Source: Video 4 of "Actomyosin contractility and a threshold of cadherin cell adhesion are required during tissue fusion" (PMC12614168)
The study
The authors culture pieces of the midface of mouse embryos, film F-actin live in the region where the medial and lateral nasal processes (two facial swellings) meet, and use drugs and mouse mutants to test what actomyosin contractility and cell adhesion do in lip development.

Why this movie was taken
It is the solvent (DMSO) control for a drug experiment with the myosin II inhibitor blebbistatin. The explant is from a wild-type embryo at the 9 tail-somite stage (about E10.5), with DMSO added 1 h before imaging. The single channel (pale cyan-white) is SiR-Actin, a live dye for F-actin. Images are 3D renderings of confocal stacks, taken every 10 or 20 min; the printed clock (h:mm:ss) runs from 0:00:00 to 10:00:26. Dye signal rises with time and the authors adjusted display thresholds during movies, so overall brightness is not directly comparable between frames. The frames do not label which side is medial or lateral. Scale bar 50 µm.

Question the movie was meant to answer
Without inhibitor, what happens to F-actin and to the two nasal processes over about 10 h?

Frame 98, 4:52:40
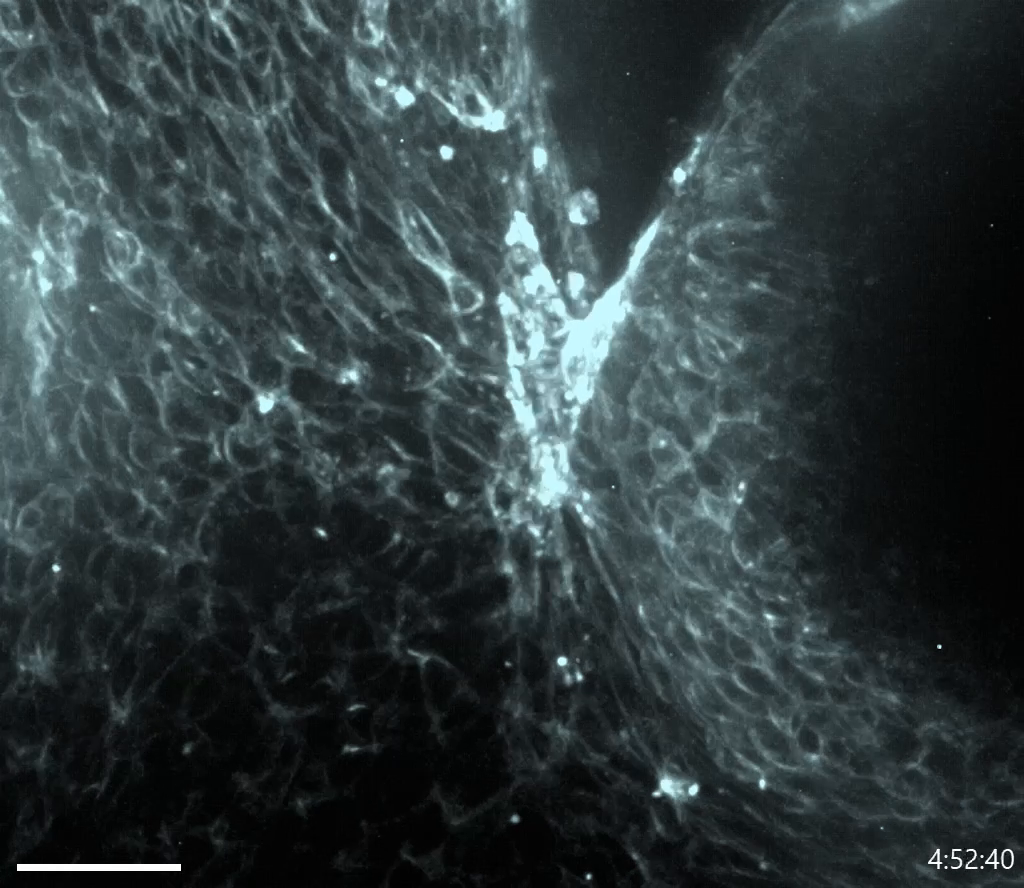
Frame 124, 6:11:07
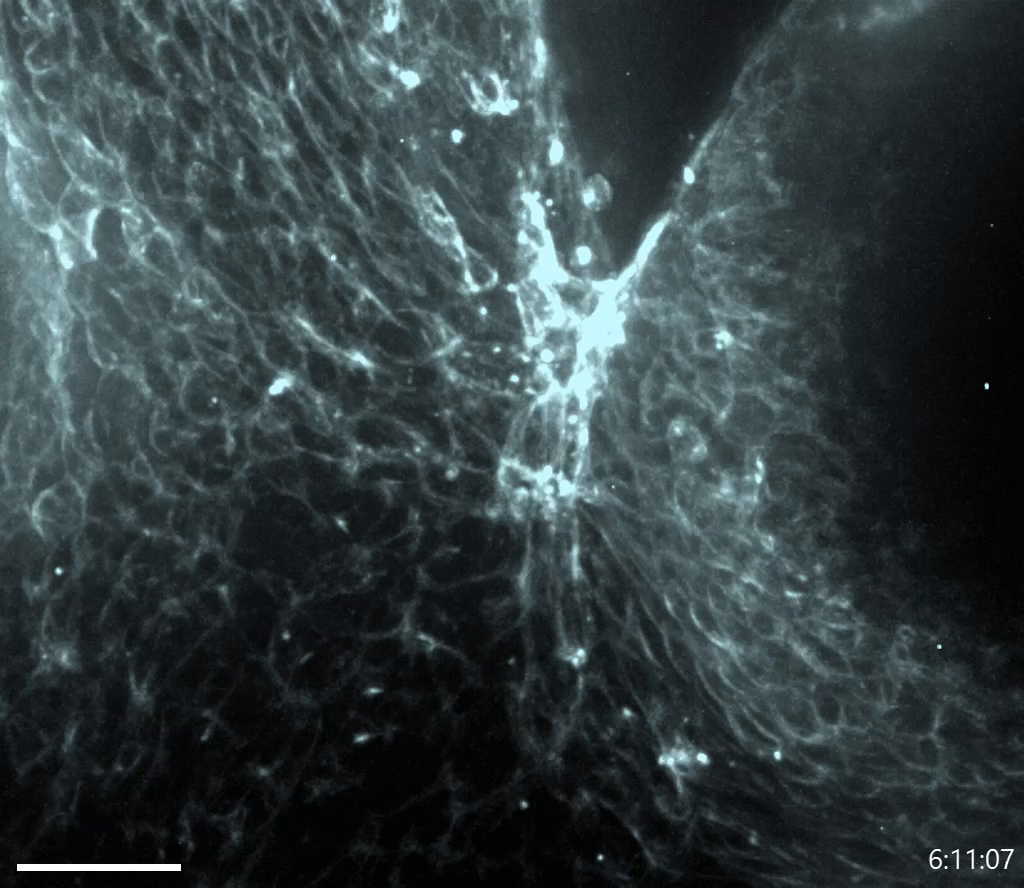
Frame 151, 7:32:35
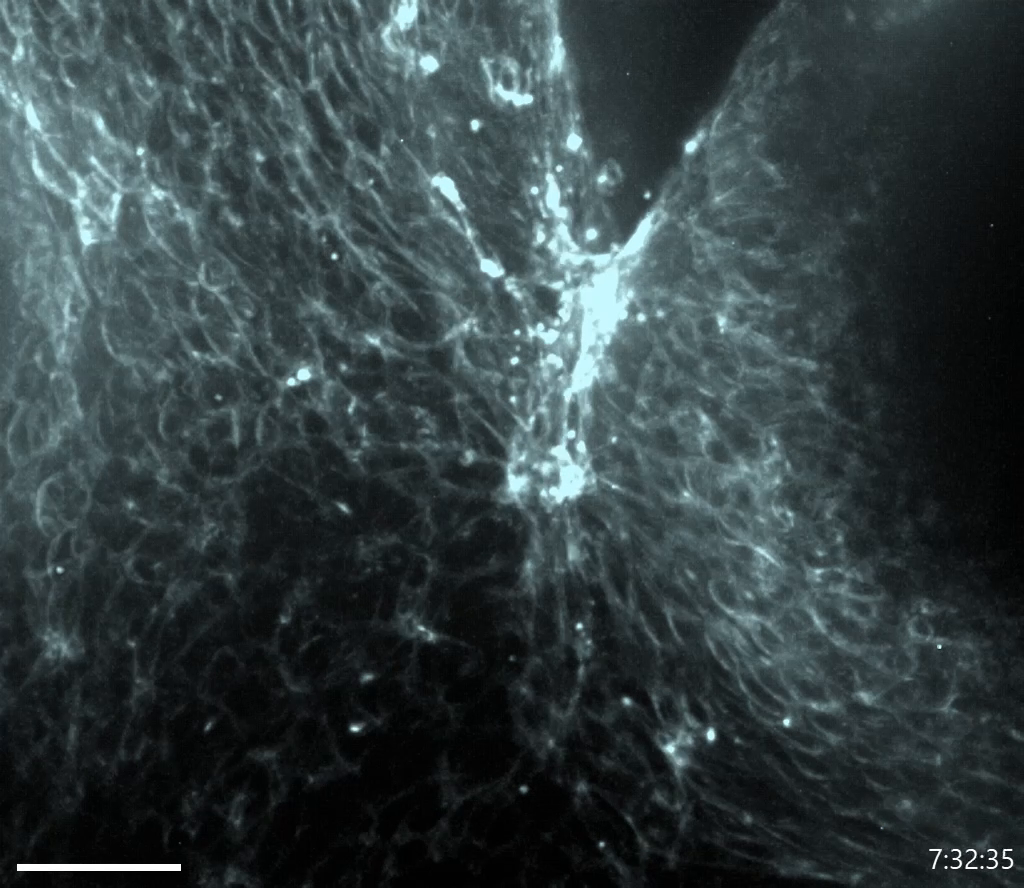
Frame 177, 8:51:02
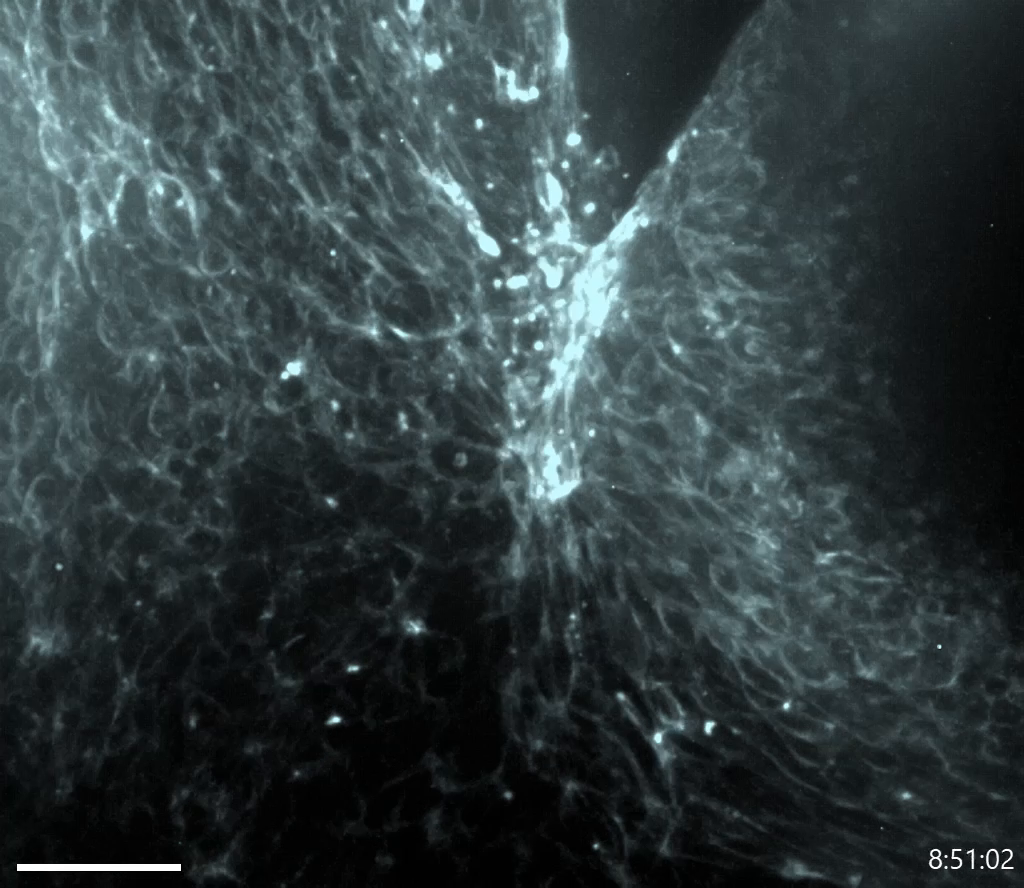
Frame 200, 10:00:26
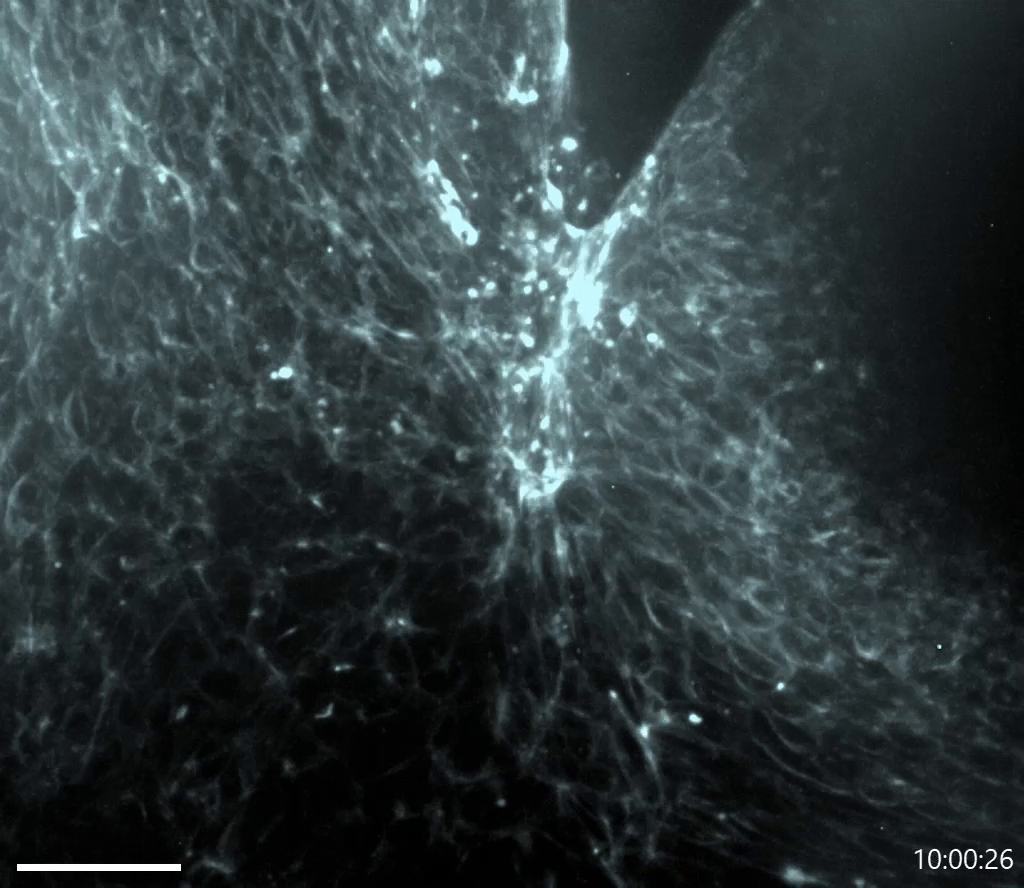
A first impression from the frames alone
A transient actin bridge forms, straightens, thickens and breaks, then a new arc appears higher up. Seen: actin crosses the notch base by 6:11, straightens by about 6:50, is thick near 8:00, thins to a beaded link by 8:51 as the base sharpens to a V, and a smooth arc lines the base by about 9:42-10:00. Inference: closure could proceed in ratchet-like rounds, with a short actin span assembling between the margins, shortening, being dismantled as contact is made and then replaced. That differs from one continuous cable zipping. Only one full round and the start of a second are visible, so a cycle is a guess.

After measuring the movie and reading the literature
Actin span at lip notch narrows, then re-forms
In one of one control explant at this stage, a short actin band spanned the base of the gap between the two nasal swellings while the gap just above it narrowed by about half, then the band thinned and a curved edge reappeared; whether the band pulls, breaks or repeats was not tested.

First, the limits. This is one sequence in one explant, with no clear repeat in five other movies. The tests that would show contraction (myosin label, a cut with recoil), cell identity (membrane label) and depth (raw z-stacks) cannot be run here. The one test of a stepwise drive that I could run came out against it, within error: the base stalls or slips back while the gap narrows most.

What is seen is real. At about 6 h the open notch changes from a V to a flat-based cup with an actin line running between the bright margins and a dim compartment beneath. The line straightens, is thickest near 8 h and then thins to a beaded link as the base becomes a V. By about 9:30 a smooth concave arc lines the base. Each stage spans several of the 61 real images.

The gap just above the base is about 61 px before the bridge, 76 px (23 um) at frame 128, 37 px (11 um) at 177, and 51-53 px at the end. This proxy also responds to the base changing shape. The link's weakest point falls only to its starting level, the same as before the bridge, so a break is not shown. The base rises 70 px, but neighbouring tissue moves 42-58 px, leaving 4-9 um of advance.

The best reading, about even odds, is that vertex cells shorten their free edges and join the seam, as in the mouse spinal neural tube (PMC7008250; PMC13754217). Struts beneath the span at frame 157 fit cell borders. Passive narrowing by tissue movement is the main rival; a bar across the notch in the blebbistatin movie, judged by eye, favours it or at least shows that a span need not mean contraction. A repeating ratchet is unlikely on this evidence: no break, one round, and the left stub persists into the second arc.

In the source paper I viewed Figs 1, 2, 9 and S1 and Table S3 and the text passages on this experiment. Fig. 2 plots start-to-end closure but skips the bridge stage. The authors already report cable zippering at 16ts. What is left as new is a similar-looking span in one 9ts lip explant, a possible new case of a known mechanism.

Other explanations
1. Passive bridging (about 30%): growth or drift brings the processes together and the span only lines the base. For: tissue itself moves up 42-58 px of the 70 px rise; base stalls while the gap narrows; a bar also forms under blebbistatin (by eye). Against: the span is straight and bright during narrowing, which suggests but does not prove tension.

2. Projection effect (about 15%): the arc lies at another depth and tissue rotation sharpens the V. For: rendered stacks, large motion, no z data. Against: the arc joins both margins and moves with the compartments beneath.

3. True ratchet, spans assembled, dismantled and replaced (about 5%). For: one narrowing then re-widening with a new arc; weak plateau in base position. Against: no measured break, one round in one explant, 0 of 5 clear repeats, left stub persists from frame 171 to 191, plateau near registration error.

4. Display scaling or debris as the main cause: unlikely, since the span lasts over many independent images with tissue background steady at 78-89. Debris does corrupt the automatic widths.

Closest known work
Nearest, PMC7008250 (opened at the relevant passages): mouse spinal neural tube, live membrane imaging; zippering cells progressively shorten their free edges, form a semi-rosette and exit as the next cells enter; cites Ciona. Same geometry; differs in tissue and integrin mechanism. What is left as new: a similar-looking actin span at the MNP-LNP notch in one 9ts explant.

PMC13754217 (opened at passages): spinal zippering by cable and leading-edge border constriction and cell partner exchange; semi-rosette constriction persists under ROCK inhibition. Differs in tissue.

PMC12614168 (source, opened): cable zippering in the same tissue; no form-narrow-re-form sequence in what I read.

PMC4388528 (search abstract only): actomyosin-dependent convergence and extrusion in the secondary palate; no notch span in the abstract.

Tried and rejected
Flood-fill notch segmentation failed; replaced by a first-hit contour checked by overlay, unreliable before about frame 101 and at frame 200, with debris cutting automatic widths, so margin runs were picked by hand. Base values in a check were entered from a check, with frame 200 set by hand. No positive control was available for the break measure, which gave the same values before the bridge existed. Literal break: not supported. Shortening driving stepwise base advance: came out against, within error. v5 bar not quantified; v1 not opened. No calls remain, so further tests could not be run.

